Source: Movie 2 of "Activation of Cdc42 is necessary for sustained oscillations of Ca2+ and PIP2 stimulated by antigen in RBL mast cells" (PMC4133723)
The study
The authors compare RBL-2H3 mast cells with B6A4C1, a chemically mutagenised RBL subline originally selected for deficient stimulated degranulation, to ask what the Rho GTPase Cdc42 does in signalling after antigen crosslinks IgE bound to its receptor, FcεRI.

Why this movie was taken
It records single-cell calcium in B6A4C1 cells. Cells transfected with the calcium sensor GCaMP3 (green, brighter when cytoplasmic calcium rises) and sensitised with IgE were given multivalent antigen (DNP-BSA, 0.2 µg/ml in the methods) just before the movie begins. Expression may differ between cells. Single panel, live confocal imaging, 40× water objective, 37°C. The printed clock runs from 0 to 466 s over 234 frames, about 2 s apart. No scale given.

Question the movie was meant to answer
How does calcium in individual cells change over time after antigen is added, and do cells differ from one another?

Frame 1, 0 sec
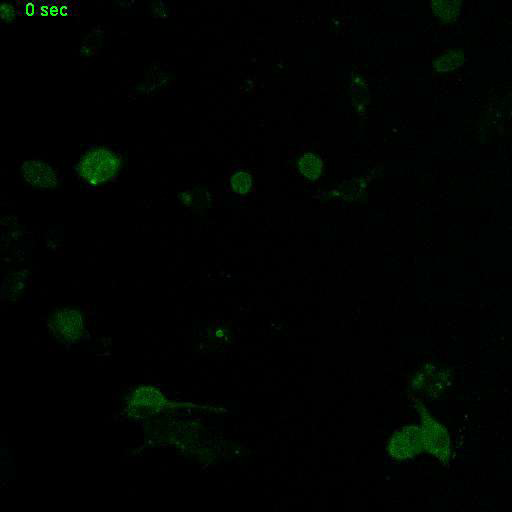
These are mast cells whose FcεRI receptors carry IgE, and multivalent antigen has just been added to crosslink them. In RBL cells generally, crosslinking lets Lyn and Syk phosphorylate the receptor and the adaptor LAT. PLCγ then cleaves PIP2 into IP3, and IP3 releases calcium from the ER. As the ER empties, STIM1 opens Orai channels in the plasma membrane; their influx sustains the signal, often as oscillations, and helps drive granule release. GCaMP3 reports the cytoplasmic result, so the movie asks whether cells of the mutant line (probably B6A4C1) can start and sustain this response, and whether they do so together.

At the first frame most sensor-expressing cells look near rest: signal is low and fairly even through rounded cell bodies, the touching pair and the cell with a long, thin process. One rounded cell outshines its neighbours, but a single frame cannot separate raised calcium from more sensor. Several very faint cells show only scattered puncta, perhaps sensor or autofluorescence in vesicles, and probably express little GCaMP3. Each cell is therefore best judged against its own starting level. No response can be identified yet, which fits the signalling steps that must precede calcium release.

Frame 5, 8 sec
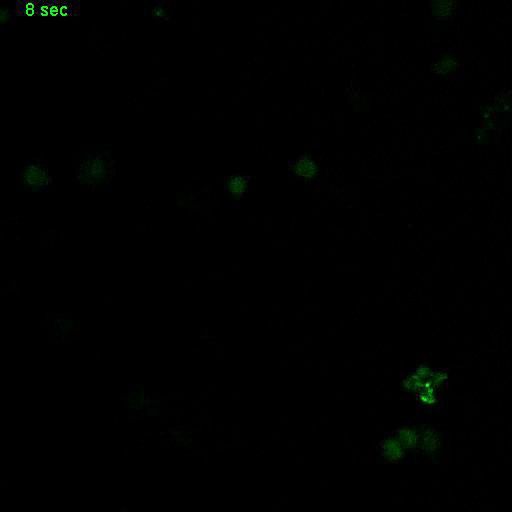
No calcium response can be identified in these mast cells during the first 8 seconds. Up to about 4 seconds each cell holds its starting GCaMP3 signal, as expected while receptor crosslinking, PLCγ activation and IP3 production are still building.

The dimming that follows is almost certainly a jump in focus during the 6-second scan, not calcium falling: cells scanned early in that frame are unchanged, while those scanned later have already altered, outline included. The new plane probably lies higher above the coverslip, because the flat cell bodies and the long process vanish while rounder, taller cells persist as smaller profiles. The formerly brightest cell almost disappears, so little of it reaches this level. The punctate cell now shows a bright, lobed surface, perhaps blebs or ruffles, but this was exposed by refocusing and is not evidence of activation. The "touching pair" gives three rounded profiles here, so it may be three cells or lobed tops. Starting levels must be reset from this plane.

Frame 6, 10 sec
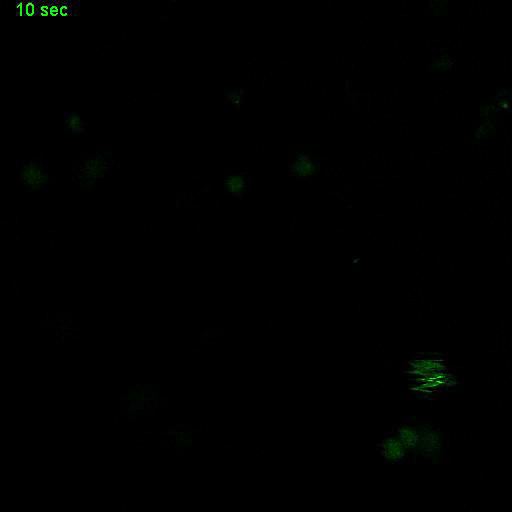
The mast cells still show no calcium response at 10 seconds. The attached cells, including the trio, keep their positions and none brightens. Several dim slightly, and the cells near the upper right edge nearly fade out, which fits a focal plane that is still settling rather than calcium being pumped out of many cells at once. The steps between receptor crosslinking and IP3-driven release are probably still under way.

The bright lobed cell is broken into sideways-shifted, zigzag streaks, so it swung back and forth while the scanner crossed it. Blebs or ruffles driven by actin change over seconds, far too slowly for this, so that earlier suggestion weakens. It is more likely a loosely held, perhaps damaged cell or clump rocked by liquid flow, probably from adding antigen. Small bodies also appear in previously empty places while others vanish, as expected of floating cells or fragments. These mobile objects cannot be used to judge calcium.

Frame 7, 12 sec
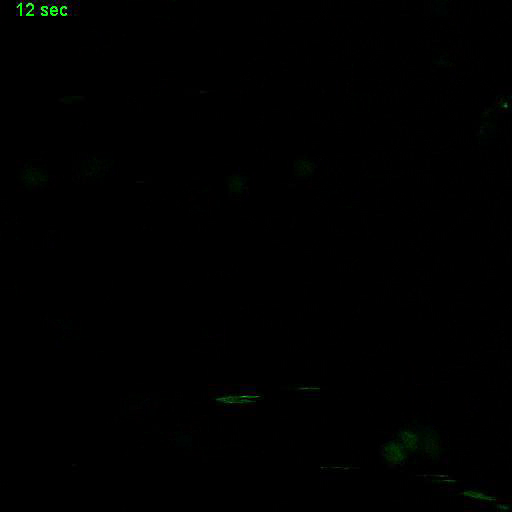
The mast cells have still not produced a detectable calcium rise at 12 seconds. The trio and the four rounded cells in the upper half hold their positions, so they are attached, probably through integrin adhesions that resist the moving liquid. Their GCaMP3 signal is a little lower again, together and without one cell leading, as expected if the focal plane is still shifting. Calcium extrusion is unlikely, since no rise preceded it.

The bright lobed body has left its place above the trio, which supports its being loose rather than a spread, signalling cell. Several thin streaks now lie elsewhere, one about as long as that body was wide, but whether it is the same object cannot be told. Such flattened shapes fit cells or fragments sweeping past during only a few scan lines. Two small bodies in the upper part are also gone, with streaks nearby, so these were probably floating too. Flow from antigen addition probably continues, helping to mix antigen across the dish.

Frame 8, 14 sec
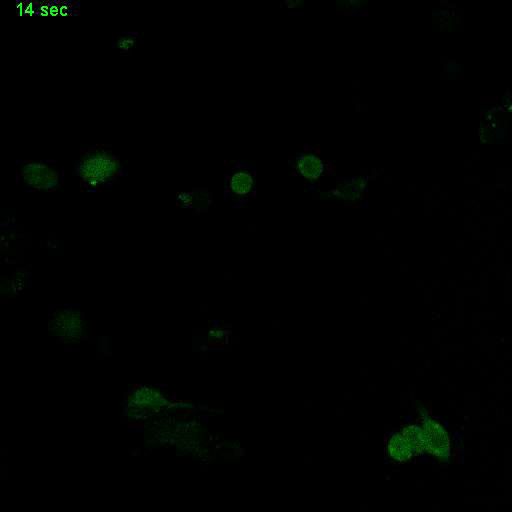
The mast cells come back into view mainly because focus returned to near the coverslip, not because they all released calcium within 2 seconds. Outlines sharpen as GCaMP3 signal rises, and flat structures reappear with it: the lower-left cell with its thin process, and faint spread cells that show puncta again. A calcium rise would brighten cells but would not restore their shapes. This supports reading the earlier dimming as defocus.

The trio now shows three distinct bodies, one with a tapering process, so it is probably three adhering cells rather than two with lobed tops. The streaks are gone, and no lobed body sits above the trio, consistent with loose material carried off or left out of this plane.

GCaMP3 is moderate and fairly even within most cell bodies, with no obvious strong responder. A small rise hidden by refocusing cannot be excluded, so this plane offers the better baseline for what follows.

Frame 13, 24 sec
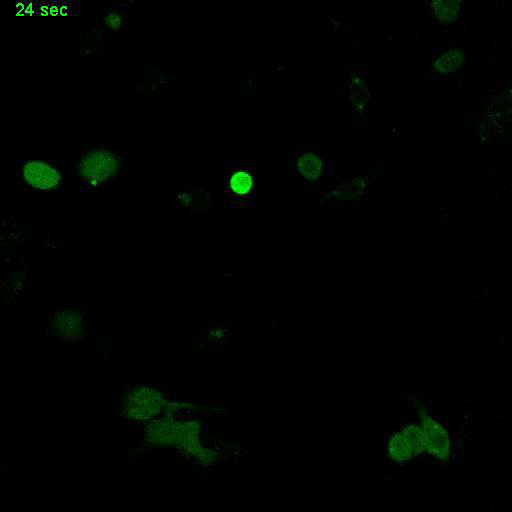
The first mast cells now release calcium, abruptly and one by one rather than across the field. After focus settled by 16 seconds, GCaMP3 stayed steady until 22 seconds. By 24 seconds the small round central cell has brightened about fourfold, and the oval cell at the far left and the flat cell below the one with the process about three and a half times. Only the lower part of the process-bearing body brightens, in step with the adjoining flat cell; the upper part and the process hardly change. The trio and the other rounded cells hold steady in the same plane, so refocusing cannot explain this.

A quiet lag followed by a rise within about 2 seconds fits IP3 building to a threshold, where calcium promotes further opening of IP3 receptors. Orai influx may contribute, but the sensor cannot separate the two. Unequal receptor, IgE or IP3 levels probably set each cell's lag. Signal fills the central, oval and flat cells within one frame, so no wave is resolved.

The flat cell had shown little but puncta, so resting faintness did not reliably mean little sensor, as I suggested earlier.

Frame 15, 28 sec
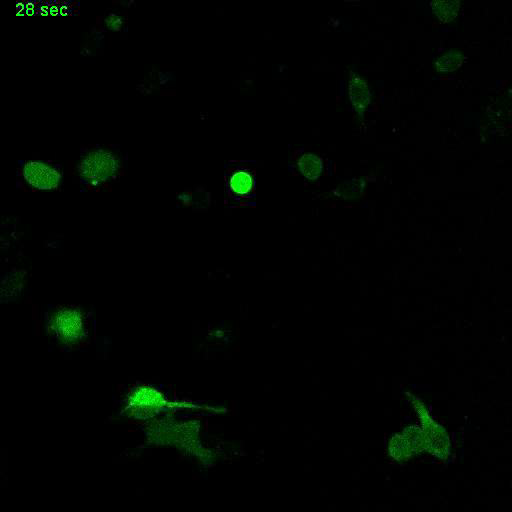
More mast cells are now recruited to the calcium response, and in two of them the rise starts in thin processes. The soft-edged cell at the lower left jumps by 26 seconds and stays high. The long process brightens several-fold by 26 seconds, along with a short process on the opposite side, while the rounded body between them rises only slightly and follows in full at 28. By then the trio's tapering process also shows more GCaMP3, while its body is unchanged. The spindle-shaped cell below and to the left of the cells near the upper right edge rises about threefold through its whole body. In RBL cells, antigen-driven calcium waves have been seen to start at protrusion tips. A small surface-rich volume could reach threshold first, though a slight focus shift could also reveal processes.

The process-bearing body splits abruptly into a bright upper part and dim lower rim, too sharp for freely diffusing calcium. The two parts also fired 4 seconds apart, the rim together with the flat cell. Two overlapping cells is the likeliest reading, the rim probably belonging to the flat cell.

The central, oval and flat cells all stay high, so these first responses outlast 4 seconds.

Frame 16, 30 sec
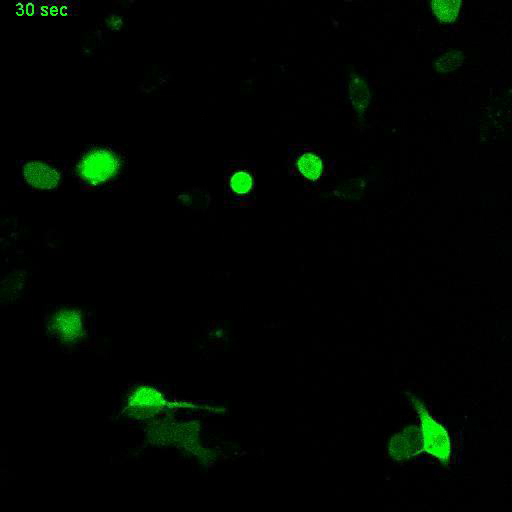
Four more mast cells release calcium within this 2-second step, each on its own schedule. GCaMP3 jumps in the large soft-edged cell beside the oval one, the rounded cell right of centre, the cell at the upper right edge and the trio's tapering member. Other cells hold or change little, so refocusing cannot explain it.

The tapering cell's process brightened at 28 seconds and its body follows now, about fourfold, strengthening the case that calcium rose first in the process. The tapering cell's two partners stay low despite touching it, so contact does not pass the rise on within this interval; gap-junction coupling is probably weak or absent.

The first responders, the central, oval and flat cells, keep their raised level with only a few per cent of decline. Release and probably Orai influx therefore still match or exceed what SERCA and plasma-membrane pumps remove, and none of these first responses has ended. Whether any of these cells falls and fires again will show if these are oscillations.

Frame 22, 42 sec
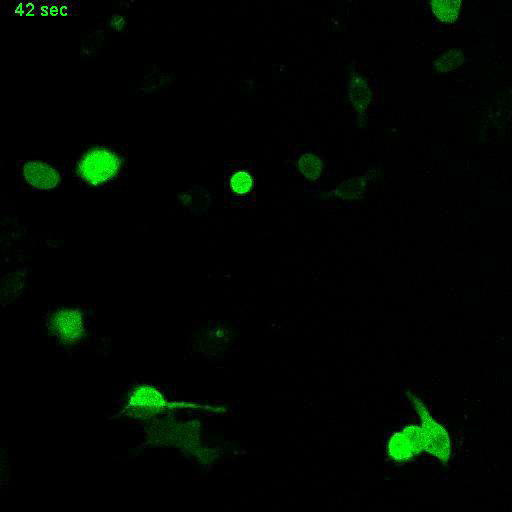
The mast cells are still being recruited one by one, while early responders diverge: some end their transient and others hold calcium high. In the trio, GCaMP3 jumps in the middle cell at 34 seconds and in the outer one only at 42, so the rise passes in order of contact from the tapering cell, which has itself sagged by about a third. That makes my earlier dismissal of coupling too firm, since a slow relay by gap junctions or released ATP is possible. However, unconnected cells show similar scatter, so chance order fits equally well.

The elongated cell right of centre also fires, its processes standing out by 32 seconds and its body peaking at 34, then falls by 42. The oval cell near the upper right edge fires at 32 and falls by 40, and the rounded cell right of centre drops by 38. These transients last about 8 seconds, too brief for GCaMP3 bleaching; pumps and closing IP3 receptors probably end them. The central cell and the large soft-edged cell stay high for at least 18 and 12 seconds, perhaps through continued Orai influx, though sensor saturation could hide oscillations. The far-left oval cell also stays raised, with only a shallow dip near 34 seconds and recovery by 40, so calcium ripples there on a plateau.

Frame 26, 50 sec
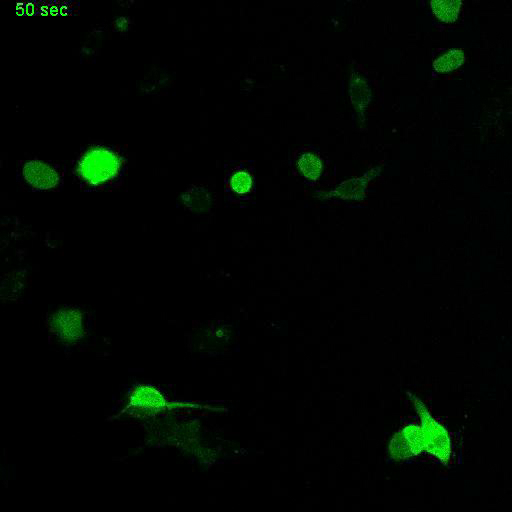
Several mast cells now fire a second time, the first good evidence that calcium oscillates here. In the trio, the middle cell's GCaMP3 signal falls by 44 seconds and jumps again at 48, about 14 seconds after its first rise. The oval cell near the upper right edge returns at 48, about 16 seconds after its first. The rounded cell right of centre and the elongated cell beside it also rise again between 44 and 50, more weakly in the rounded cell. Their stores probably had time to refill through SERCA, fed by Orai influx, while IP3 receptors recovered from calcium inhibition.

The outer trio cell stays high until 46 and falls by 50, as the middle cell climbs. The tapering cell dips by about a third near 42 and recovers by 48–50, so it peaks together with the middle cell. Two members in step and the third opposed does not fit tight coupling of all three, though a slower relay remains possible.

A faint cell left of the central one also begins to rise. The central cell finally starts to dim after some 26 seconds, while the lower soft-edged cell falls sharply from 46 onward after 20 seconds high, so sustained and spiking responses coexist.

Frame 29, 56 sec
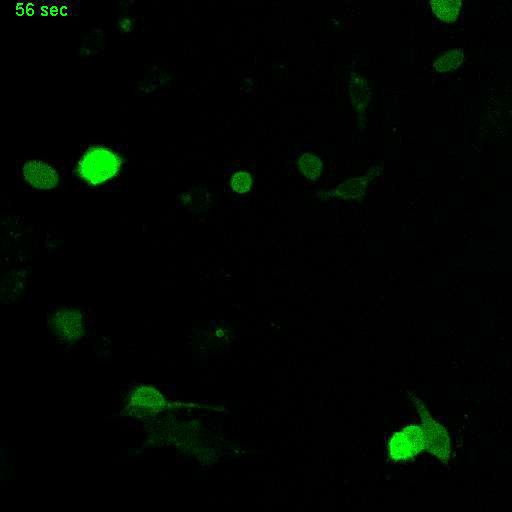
The outer cell of the trio now fires a second time, while most other active mast cells clear calcium. Its GCaMP3 signal jumps at 54 seconds, 12 seconds after its first rise and 6 after the middle cell's second. The middle cell led by 8 seconds in the first round too, so the order repeats. A slow relay could do this, but so could two independent oscillators with similar periods that keep their initial offset.

The tapering cell drops from its second peak to less than half by 56, faster than the middle cell, which starts down more slowly. The central cell, the upper cell with the long process, the oval cell near the upper right edge, the rounded and elongated cells right of centre and the faint cell beside the central one also dim. Outlines persist and the outer trio cell brightens, so refocusing is unlikely; pumps are probably outpacing release and entry. The large soft-edged cell stays very bright, where saturation could hide fluctuations, and the cell at the upper right edge also remains raised.

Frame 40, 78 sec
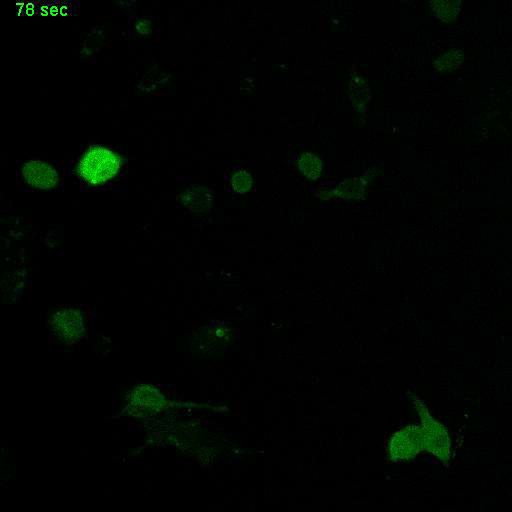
The mast cells mostly clear calcium now, but two of the trio keep oscillating. The outer cell's GCaMP3 signal falls by 64 seconds, climbs again by 70, peaks near 74 and drops by 78: a third spike, about 16 seconds after its second. The middle cell brightens more weakly around 64–68 and again precedes it. Three rounds in the same order strengthen the case for weak coupling, though similar independent rhythms remain possible. The tapering cell, which led the first round, makes only a small rise that peaks near 70, after the middle cell, so it does not clearly pace this round. Repeated IP3 receptor opening, recovery and store refilling would explain these pulses.

The large soft-edged cell finally dims after some 40 seconds, revealing internal patches that probably reflect sensor-poor nucleus or organelles once signal leaves saturation. The cell at the upper right edge ends an unusually long first response, falling between 62 and 70 after more than 30 seconds high. The central cell and the oval cell near that edge also fall, without new spikes. Their outlines persist, so pumps probably now outpace entry and release. The far-left oval cell declines only slowly and with small ripples, still more than twice its starting level.

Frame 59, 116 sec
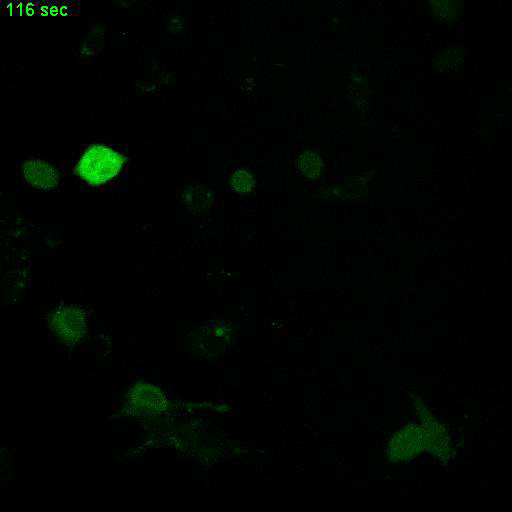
The large soft-edged mast cell beside the far-left oval cell now oscillates on top of raised calcium. Its GCaMP3 signal dips by 84 seconds, peaks near 94, halves by 104 and peaks again at 114. The oval neighbour makes smaller swings at different times, so refocusing cannot explain it and each cell appears to keep its own rhythm. The dimming I described at 78 seconds was therefore not the end of the soft-edged cell's response. Peaks roughly 20 seconds apart fit repeated IP3-driven release, with Orai influx probably keeping the floor high.

In the trio, the middle cell spikes at 84 and makes weaker rises at 94 and 104; the outer cell follows each time, near 88, 98 and 112–114. The order has now held for six rounds, while spikes shrink from several-fold to less than half above their floor. Either their drive is waning or their stores are refilling less fully.

Most other cells stay quiet and slowly dim, especially the elongated cell and those near the upper right edge. Calcium clearance, bleaching and slight focus drift could all contribute.

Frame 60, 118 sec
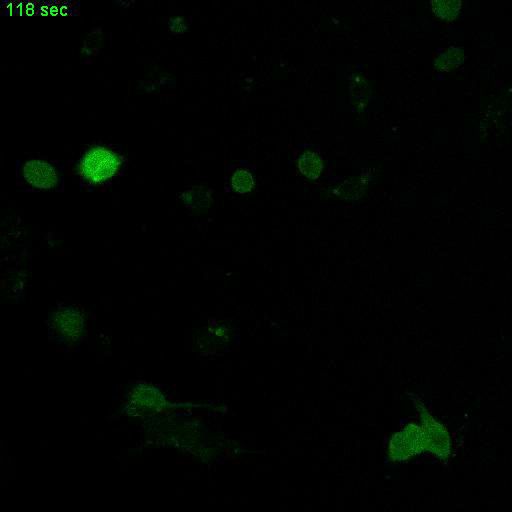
The mast cells show no clear new calcium event in these 2 seconds. Most of the change fits a small focus step through a slightly tilted field, because shapes change along with GCaMP3 signal. The two cells near the upper right edge, the elongated cell and a punctate cell at the right edge all sharpen as they brighten, and the trio's outlines become crisper. Meanwhile the large soft-edged cell loses its pointed corners and shrinks in profile, and the flat cell below the process-bearing one loses detail. If the plane rose, it could leave the flat margins of cells on one side while entering cell bodies on the other.

The soft-edged cell's dimming therefore cannot be read as the end of its latest pulse, and its interior remains far brighter than its neighbours. The slow fading I described in the cells near the upper right edge and the elongated cell now looks largely due to focus drift, with less need to invoke clearance or bleaching. The trio's slight brightening is likewise too uncertain to call a spike.

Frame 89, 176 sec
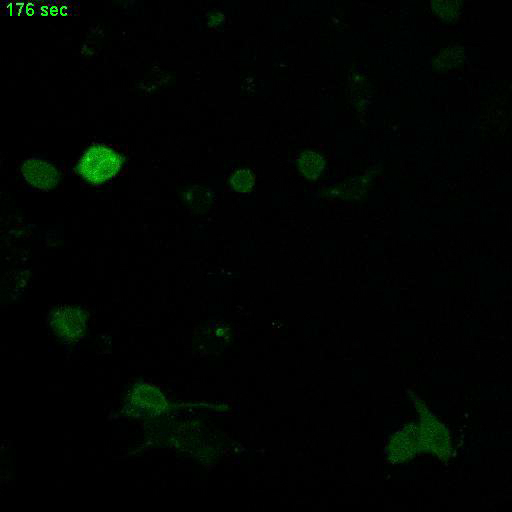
Most mast cells have stopped spiking, but two neighbours keep oscillating on raised calcium. The large soft-edged cell's GCaMP3 signal falls by 126 seconds, peaks at 134, dips again near 148 and makes weaker rises near 156 and 176, about 20 seconds apart. The far-left oval cell, still about twice its starting level, makes small swings of its own, clearest near 138 and 166. Their peaks do not keep step, and cells nearby show no matching change, so refocusing is an unlikely cause. IP3-driven release probably still pulses in both, with Orai influx supporting the floor.

The trio shows no clear new spike and dims gradually. Falling IP3, calcium clearance or bleaching could all contribute, so this is not proof that signalling has ended. The process-bearing cell shows a dim centre inside a brighter rim, probably its nucleus, where GCaMP3 is usually scarce.

The cells near the upper right edge blur as they fade, whereas the soft-edged cell's corners have returned. This supports the tilted-focus reading, so their fading cannot be taken as calcium loss. A small body near the top glides steadily about two of its own widths, so it is probably loosely attached and drifting.

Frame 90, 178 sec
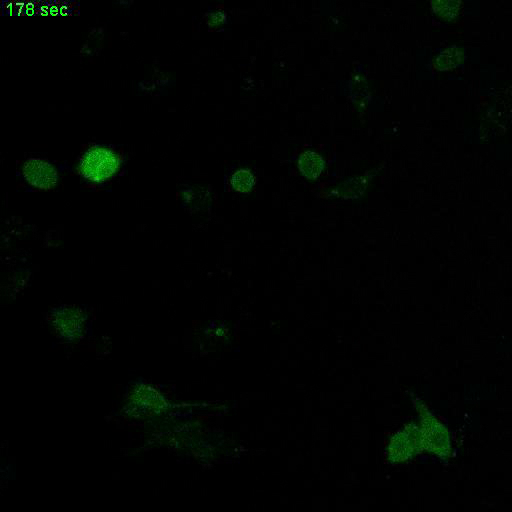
The mast cells show no clear new calcium event in these 2 seconds. The change repeats the focus step seen at 118 seconds. The two cells near the upper right edge, a cell below and to their left, and the punctate cell at the right edge regain outlines as their GCaMP3 signal rises. Meanwhile the large soft-edged cell loses its pointed corners, and the long process thins and fades. The plane has probably moved up from the flat margins and process near the coverslip on one side, while entering better-focused cell bodies on the other. That confirms the upper right cells' fading before 176 seconds was largely optical.

The soft-edged cell's interior stays far brighter than its oval neighbour, so its calcium is probably still high, plausibly fed by Orai influx. Its internal dim patch changes with the plane, so this is not evidence of local calcium release. The trio brightens only slightly, too little to call a spike.

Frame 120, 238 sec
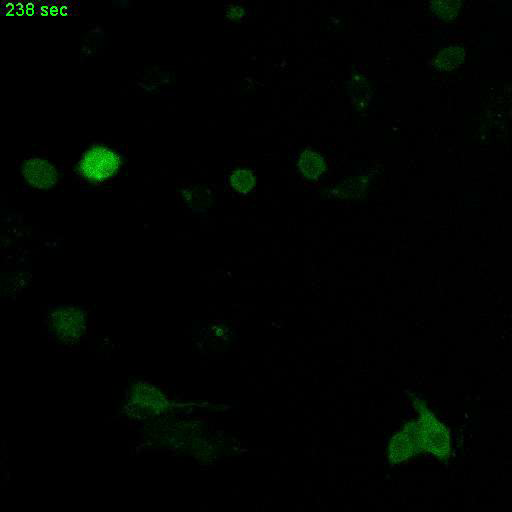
The large soft-edged mast cell and its oval neighbour now oscillate continually on raised calcium, while most other cells stay quiet. The soft-edged cell's GCaMP3 signal peaks near 190, 210 and 232–238 seconds, with troughs about a quarter lower between them. The far-left oval cell runs faster, peaking near 184, 198, 212 and 228; each rise, about a third above the trough, involves the whole cell. Two side-by-side cells with periods near 20 and 15 seconds, out of step, argue for independent oscillators. Each is probably IP3-driven release, with SERCA refilling between pulses and Orai influx holding the floor up.

The trio shows no clear new round, so its drive, probably IP3, may have fallen below the threshold for store release. The central cell makes only small rises near 204 and 220, less than half above its floor; these may be weak pulses.

By 238 seconds the soft-edged cell loses its corners and dim patch, and the long process thins, much as at 118 and 178. Steps about 60 seconds apart suggest periodic refocusing, too slow to cause these pulses. In one faint cell, a tiny ring-shaped spot persists throughout; it is probably a vesicle, not a local calcium signal, which would be expected to fade within seconds.

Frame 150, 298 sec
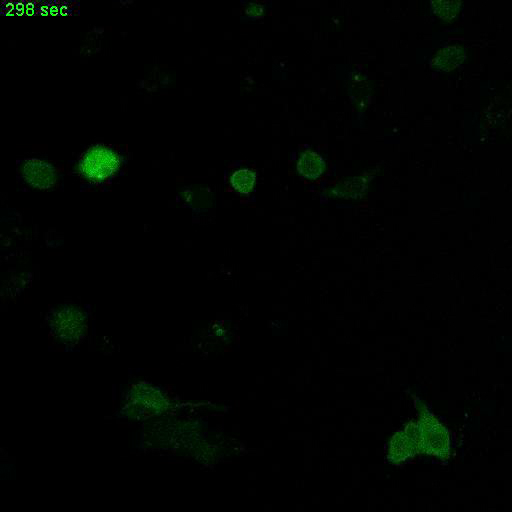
The mast cells are not simply split into high and quiet states: pairs of sustained oscillators persist, and isolated pulses return in others. The large soft-edged cell still swings by about a third, highest near 272 and 294 seconds, and the far-left oval cell keeps its faster rhythm, with peaks at 244, 258 and 274. Calcium has stayed raised in the soft-edged cell for over four minutes, which probably needs Orai influx, since stores alone would run down.

The central cell fires a brief second spike at 264 seconds, about 1.7 times its floor and gone within 4 seconds, so its quiet was a pause and not loss of response. The trio's tapering cell brightens briefly around 240, and the lower soft-edged cell makes small rises near 264 and 284. At 282 the long process brightens about twofold along its length for a single frame, while its cell body does not change. This looks like calcium release or entry confined to the process, too brief or weak to spread.

The central cell also brightens slightly toward 298 seconds, when the soft-edged cell's corners recede and the long process fades again, 60 seconds after the last such change. That further supports periodic refocusing, so this slower brightening is not secure.

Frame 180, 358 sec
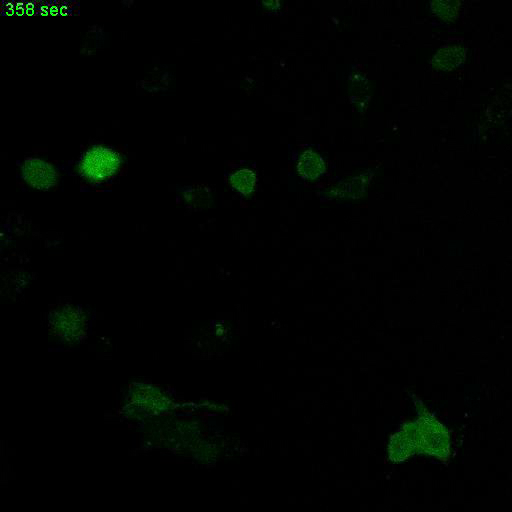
The mast cells keep signalling unevenly: the large soft-edged cell and its oval neighbour oscillate on raised calcium, and others make small isolated pulses. The soft-edged cell, raised for more than five minutes, gives a clear pulse at 348 seconds, about a third above its level shortly before, and is back by 354. The oval cell peaks near 310, 326, 340 and 356, keeping its interval of about 15 seconds. Continuing IP3-driven release on a floor of Orai influx remains the likeliest mechanism in both.

The lower soft-edged cell rises by about half at 314 seconds for one or two frames. The trio's middle cell brightens alone at 356, so its signalling is not wholly lost, but no ordered round follows in its partners. The central cell shows ripples of a quarter or so and no spike.

The central cell does change shape: its round outline gains a blunt point on its lower side by about 318 seconds and is clearly tapered by 358. Actin remodelling could push out such an edge without a new large calcium rise, as antigen-stimulated RBL cells often ruffle and spread, although a small height change could reveal an existing foot.

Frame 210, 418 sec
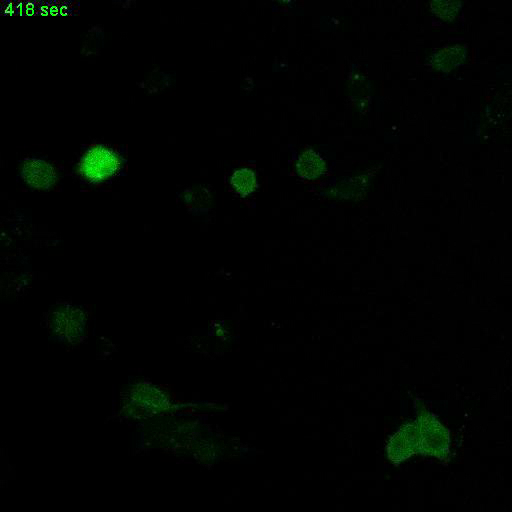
The mast cells now show new pulses nearly seven minutes after antigen, in cells that had been quiet. At 384–386 seconds the central cell and the rounded cell on its right both brighten, by about a half to two thirds, then recover by 390. The two do not touch and had not fired together before, so coincidence is as likely as a shared signal. At 400 the long process again brightens about twofold for one frame without its cell body, a second event confined to the process.

The large soft-edged cell pulses more strongly, peaking near 378, 392 and 418, each 25 to 45 per cent above the troughs. The last peak coincides with a 60-second focus step, but its rise began several frames earlier, so it is probably a genuine pulse. The oval neighbour swings on its own, with peaks near 372 and 406. The trio's middle cell makes one small rise near 372; its partners stay quiet, so the ordered rounds have lapsed, perhaps because IP3 is too low for regular store release.

The central cell's tapered edge does not extend much further: its body is rounder by 368 seconds and ends with only a small knob at its lower side. Limited actin-driven extension and a different optical section through an existing foot both fit.

